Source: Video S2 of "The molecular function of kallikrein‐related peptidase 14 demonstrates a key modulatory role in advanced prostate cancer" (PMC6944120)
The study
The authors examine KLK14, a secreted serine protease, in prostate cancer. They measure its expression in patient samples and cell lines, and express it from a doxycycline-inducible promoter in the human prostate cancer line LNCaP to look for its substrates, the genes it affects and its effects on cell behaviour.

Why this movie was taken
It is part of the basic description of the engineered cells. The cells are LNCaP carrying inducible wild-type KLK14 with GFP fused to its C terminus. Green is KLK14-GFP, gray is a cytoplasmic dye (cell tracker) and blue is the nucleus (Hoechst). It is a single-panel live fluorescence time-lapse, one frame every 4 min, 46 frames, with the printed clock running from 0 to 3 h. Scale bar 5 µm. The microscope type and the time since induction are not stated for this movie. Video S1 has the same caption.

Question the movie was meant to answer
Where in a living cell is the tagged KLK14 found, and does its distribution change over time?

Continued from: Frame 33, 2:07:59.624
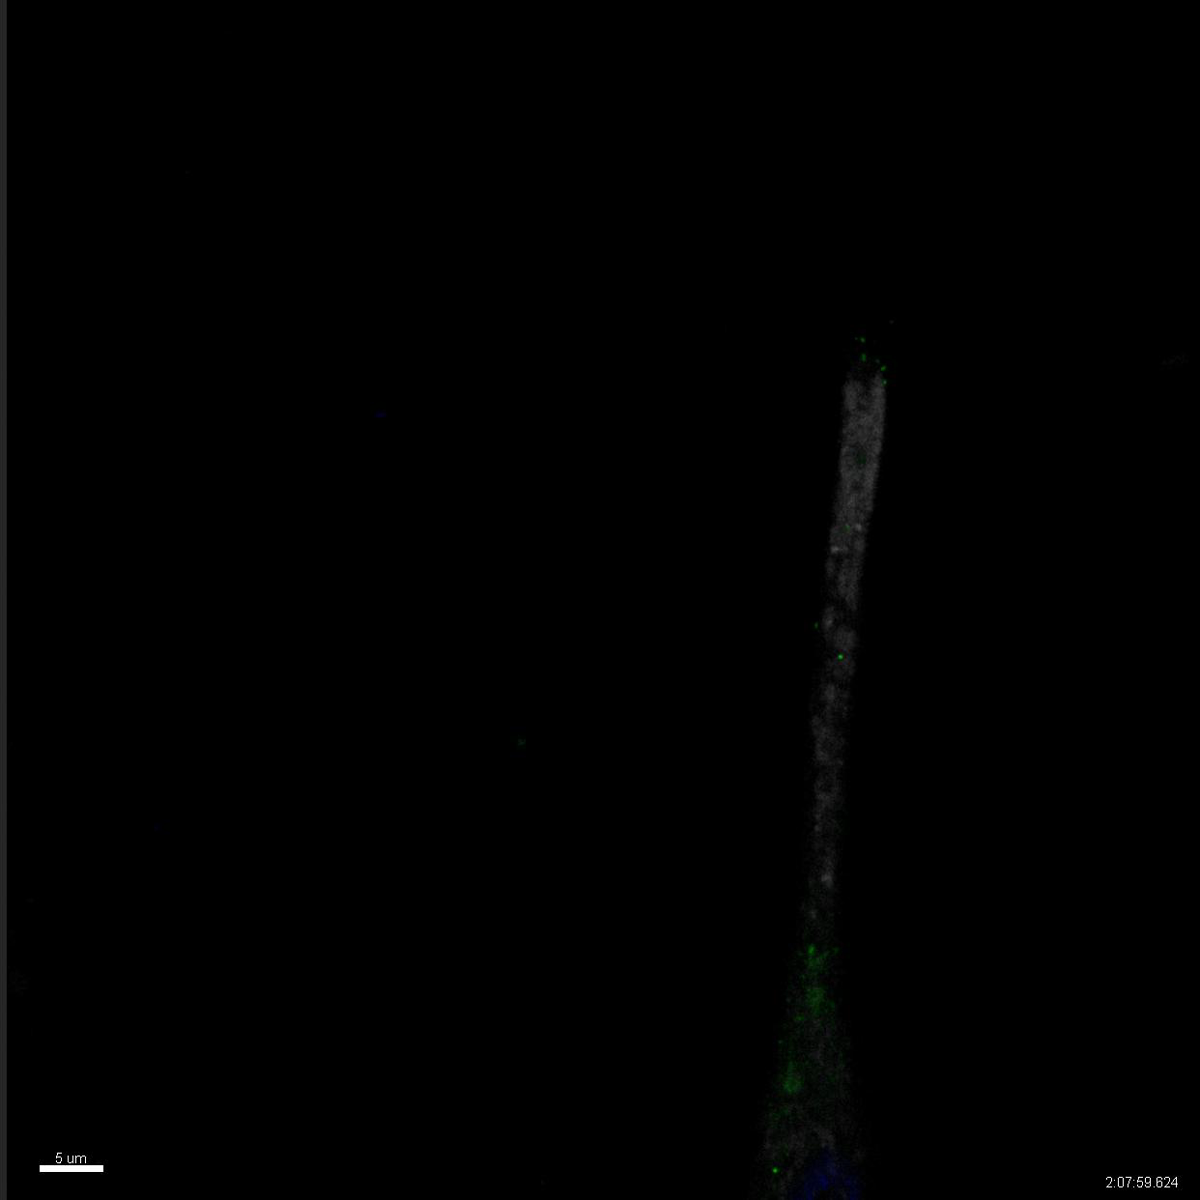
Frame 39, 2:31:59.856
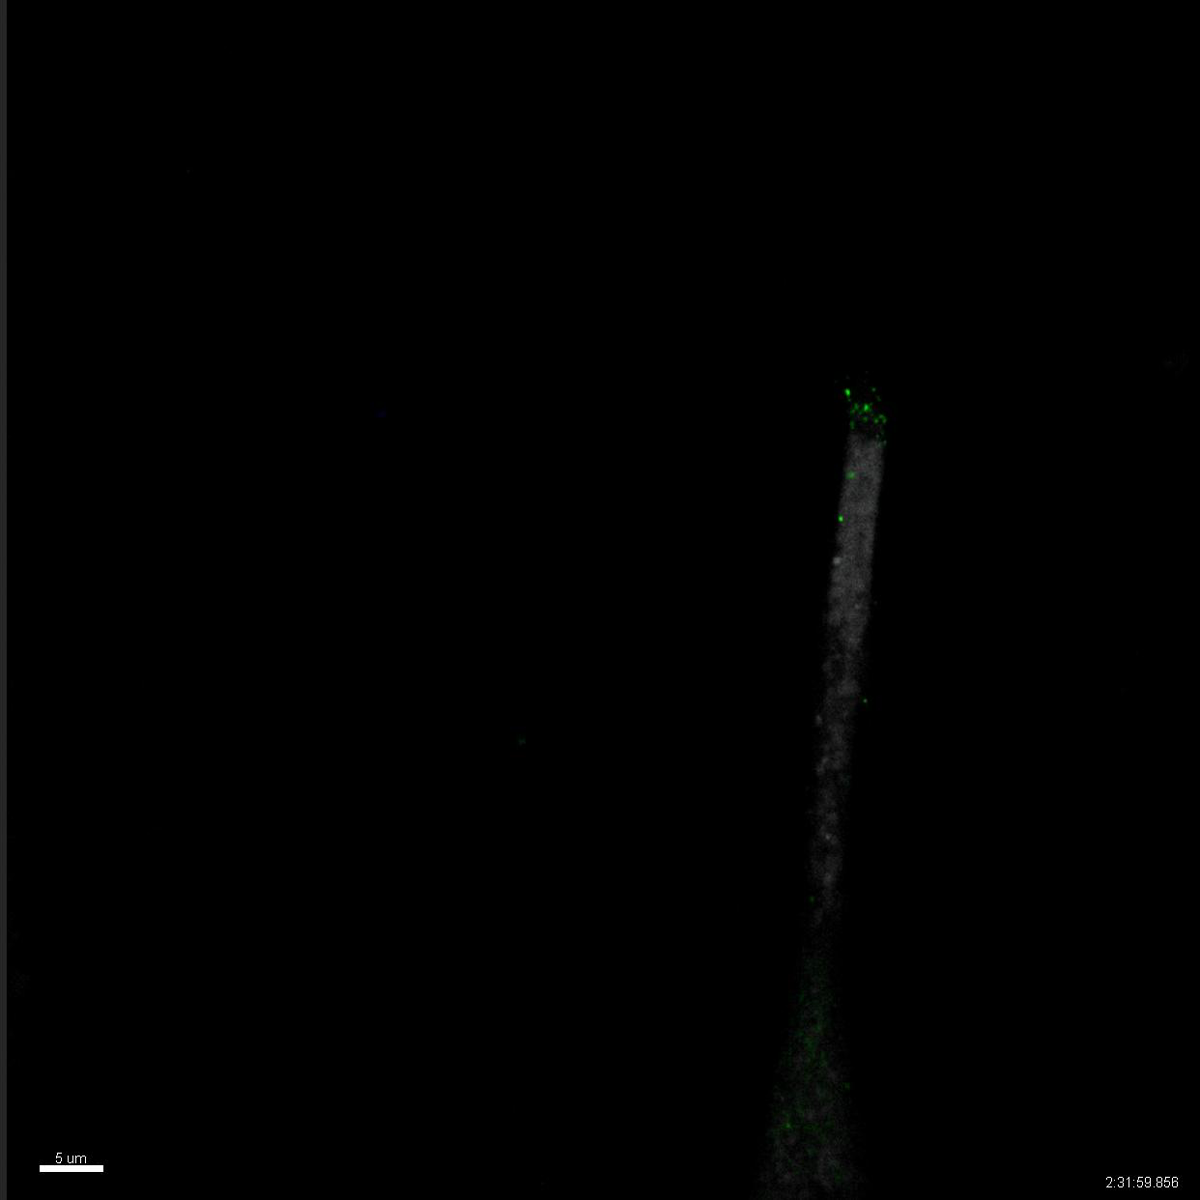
The cell draws its process tip in again while rebuilding a KLK14-GFP cluster there. The dye-filled end retreats about 4–5 µm, fairly steadily after 2:12, while background specks hold still. The puncta follow inward and stay just beyond the dye, favouring attachment to thin, dye-poor membrane over material left on the substrate.

The cluster grows from a few puncta to a dense cap in a steady rise that starts at 2:12, about fivefold in total signal by 2:32, so the earlier depletion was reversible. Carriers delivered along the shaft could supply it: single bright puncta appear nearer the tip between 2:20 and 2:32, but they change flank and cannot be linked. Crowding as membrane withdraws, or better focus, could also contribute.

The older group inside the tip brightens slightly between 2:12 and 2:20, now 7–8 µm behind the edge, and is nearly gone by 2:24. The timing would allow it to feed the cap, but no transfer is seen.

The nucleus disappears from the field after 2:12. The cone at the shaft base recedes by about 3 µm until 2:24 and then holds, so the cell body's advance slows and pauses. The pool there turns dimmer and more granular, through export or a focal change; uniform bleaching fits poorly with the bright tip.

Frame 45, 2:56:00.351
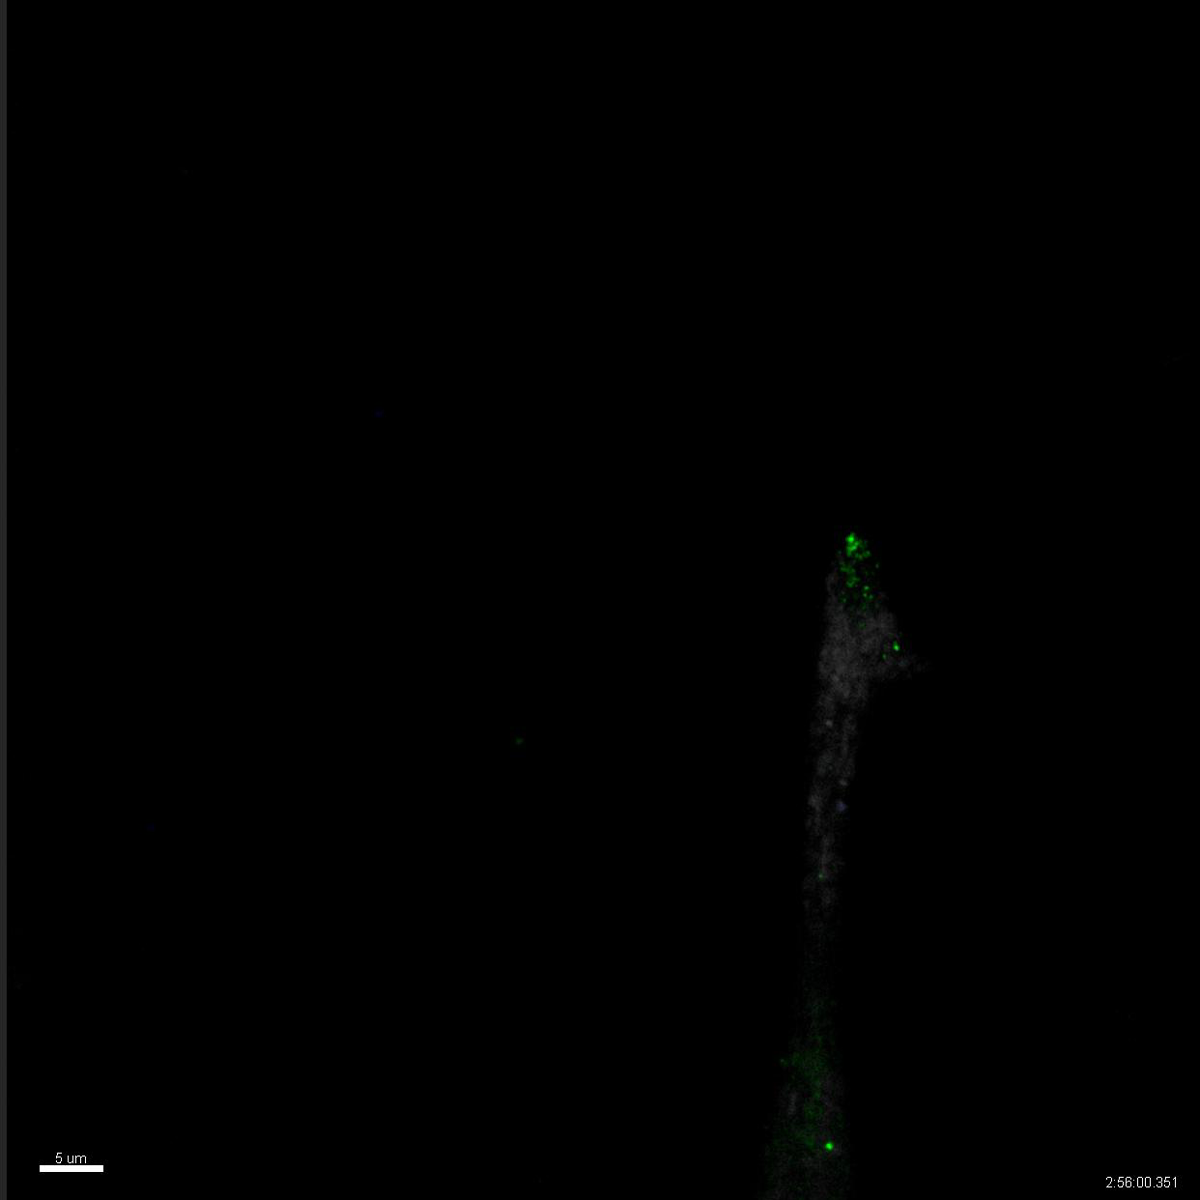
The cell hauls its process tip in by another 14 µm or so, then the tip turns round. Retraction is fastest from 2:36 to 2:44, about 4–5 µm per frame, slows to about 2 µm per frame until 2:52, and gives way by 2:56 to an outward move of 1–2 µm, while background specks hold still. By 2:40 a small bulge on one flank keeps its place along the shaft and grows sideways into a pointed lobe of about 5 µm. It may be a new protrusion anchored by an adhesion that helps stop the tip, with cytoplasm bunching into the wedge behind it.

The KLK14-GFP cluster travels the full distance inward and back out with the tip and ends partly overlapping the dye, strongly supporting carriers held by the cell rather than left on the substrate. Puncta seen on the outer shaft until 2:40 then disappear there, perhaps joining the cluster. A bright punctum reaches the lobe by 2:56.

The cone at the shaft base holds still until about 2:48, then recedes by roughly 2 µm with its pool, as if the cell body had begun to move off again. One bright punctum within the pool recurs from 2:40; if it is the same one, it drifts rearward largely with the cone, as an endosome or lysosome resident in the cell body might.

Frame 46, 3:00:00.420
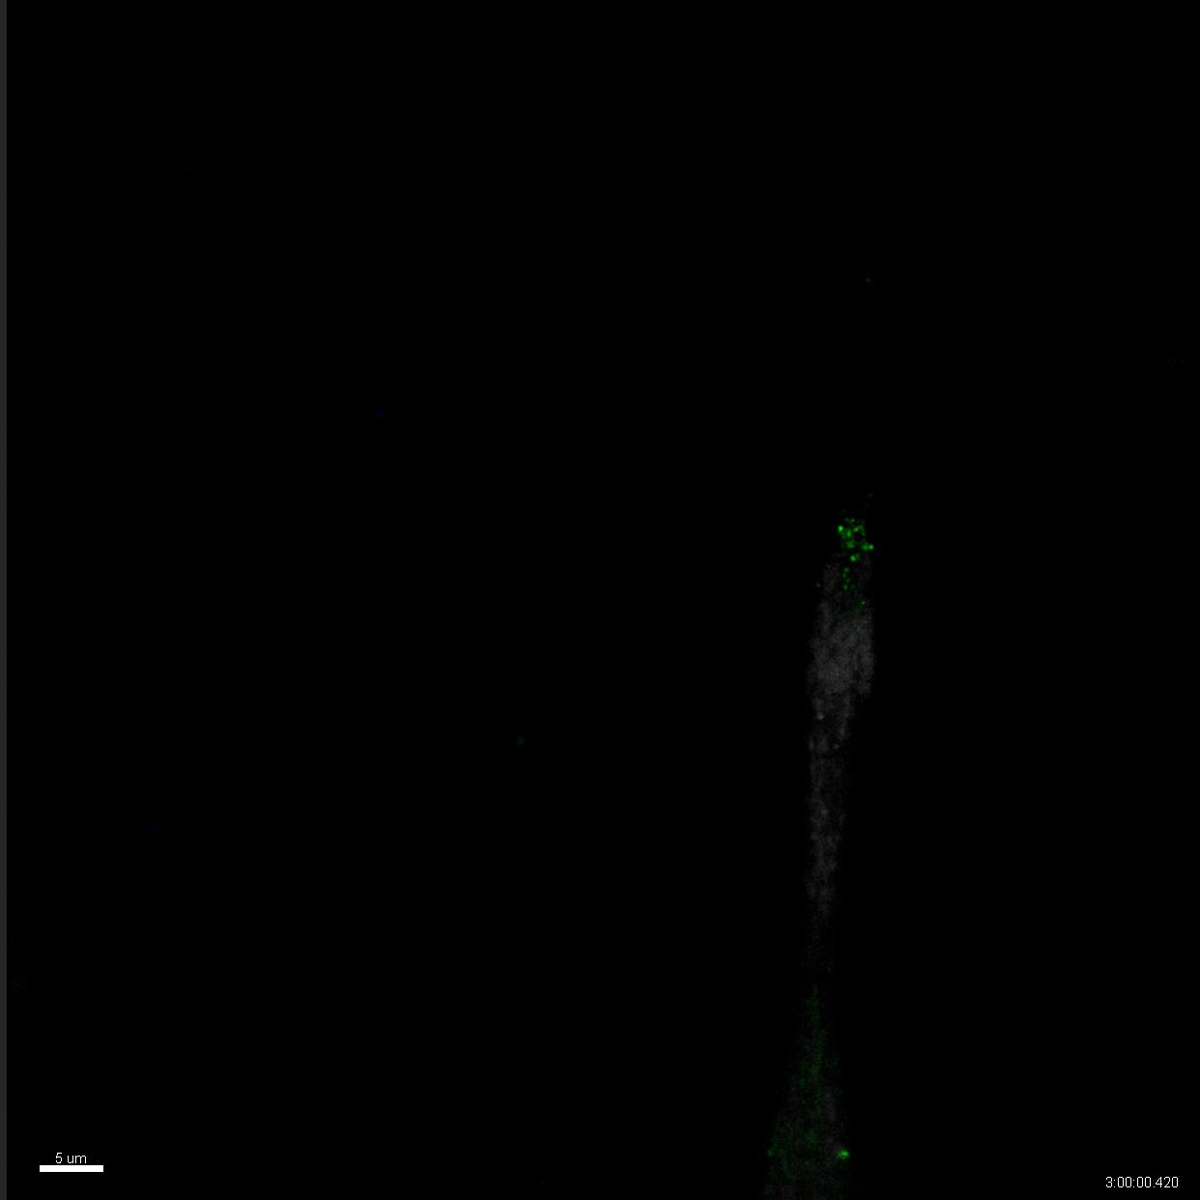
The cell withdraws its side lobe within 4 min, while the process tip pushes outward by another 1–2 µm as background specks stay put. The cone at the shaft base recedes by a similar distance, so the process, having shortened until 2:52, is lengthening from both ends. The wedge becomes a smooth spindle of cytoplasm, as if the lobe's contents flowed back into the shaft. I suggested that the lobe's adhesion halted retraction; its loss without further tip withdrawal weakens that idea, so the tip probably has its own hold or contraction has eased.

The KLK14-GFP cluster moves outward with the tip, tightening into a small group beyond most of the dye with a short trail behind. The lobe's bright punctum disappears with it, by transport, release or loss from focus. The pool stays in the cone at the shaft base, now drawn into strands pointing along the process. Its bright punctum, if the same one, shifts just over 1 µm to the margin of the narrowing cone, perhaps a slow endosome or secretory carrier. The movie ends with the same division, a reticular pool and mobile, tip-associated puncta, but without direct evidence of secretion.

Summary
This LNCaP cell makes KLK14-GFP as presumptive secretory cargo and carries it in two forms: a mesh-like pool between nucleus and process, probably ER and Golgi, and vesicle-like puncta that rearrange within minutes. Puncta concentrate at the process tip and, for the first hour, behind the nucleus.

From 0:00 to 1:04 the bent process retracts by roughly 20 µm, fastest around 0:44–0:56, and the tip cluster travels with it. By 1:12 the hooked arm straightens and the tip cluster becomes sparse, as puncta also thin out sharply behind the nucleus. Until 2:08 the cell body moves away while the tip largely holds, so the process stretches; the pool follows the nucleus. From 2:12 to 2:52 the tip retracts again, by about 17 µm, and the cluster rebuilds steadily from the start of this phase. By 3:00 the tip, with its dense cluster, has moved outward again by 2–3 µm. The pool has faded throughout: after about 0:24 its signal falls to roughly half by 1:20 and a fifth by 2:20, while the dye there does not fall. Contraction and adhesion changes could drive the movements, but neither is labelled.

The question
The movie answers this partly. KLK14-GFP lies in a reticular cytoplasmic pool and in puncta, notably at the process tip, and is largely excluded from the nucleus (0:00, 0:28, 1:04). The distribution changes: tip puncta are dense at 0:00, sparse at 2:08 and dense again at 3:00, while the pool dims and relocates with the cell body. The two-part pattern itself persists.

The movie does not identify the compartments, show transport direction or demonstrate secretion. The fading pool could reflect export, a focal change or bleaching; bleaching alone fits poorly with a late tip cluster about as bright as the first. It shows one cell in what appears to be an optical section, with the nucleus out of view after 2:12, no organelle markers and no check that the fusion is intact.

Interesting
The tip cluster is dense during both retraction phases and sparse while the process stretches. Retraction might concentrate carriers, or tension might alter their delivery or release; in other cells, secretion concentrates beside focal adhesions (PMC6605799). Confidence is low, with one cycle in one cell and possible focus changes; test with z-stacks of many cells, with an adhesion marker and with and without myosin inhibition.

Tip puncta often lie beyond the dye yet follow the end in both directions over many micrometres. They are probably in or attached to thin membrane; I am fairly confident they are cell-associated, but not whether they are inside. A few faint specks do stay where the tip had been (1:08–1:40), so some material may be shed. A membrane dye, with surface anti-GFP staining or a pH-sensitive tag, would distinguish these.

As the cluster thins, a KLK14-GFP group forms inside the tip and remains in a dye-poor spot about 6–8 µm behind the edge from about 1:28 to 2:20. It may be recaptured cargo in an endosome or lysosome; this is a guess that endosome and lysosome markers would test.

The main pool stays on the process side of the nucleus, which becomes the trailing side as the body moves away. The position is clear; a rear-positioned Golgi is a guess, and the cell's other end is unseen. Golgi and ER markers in wider-field movies, with a secreted GFP control, would test this and whether it is specific to KLK14.

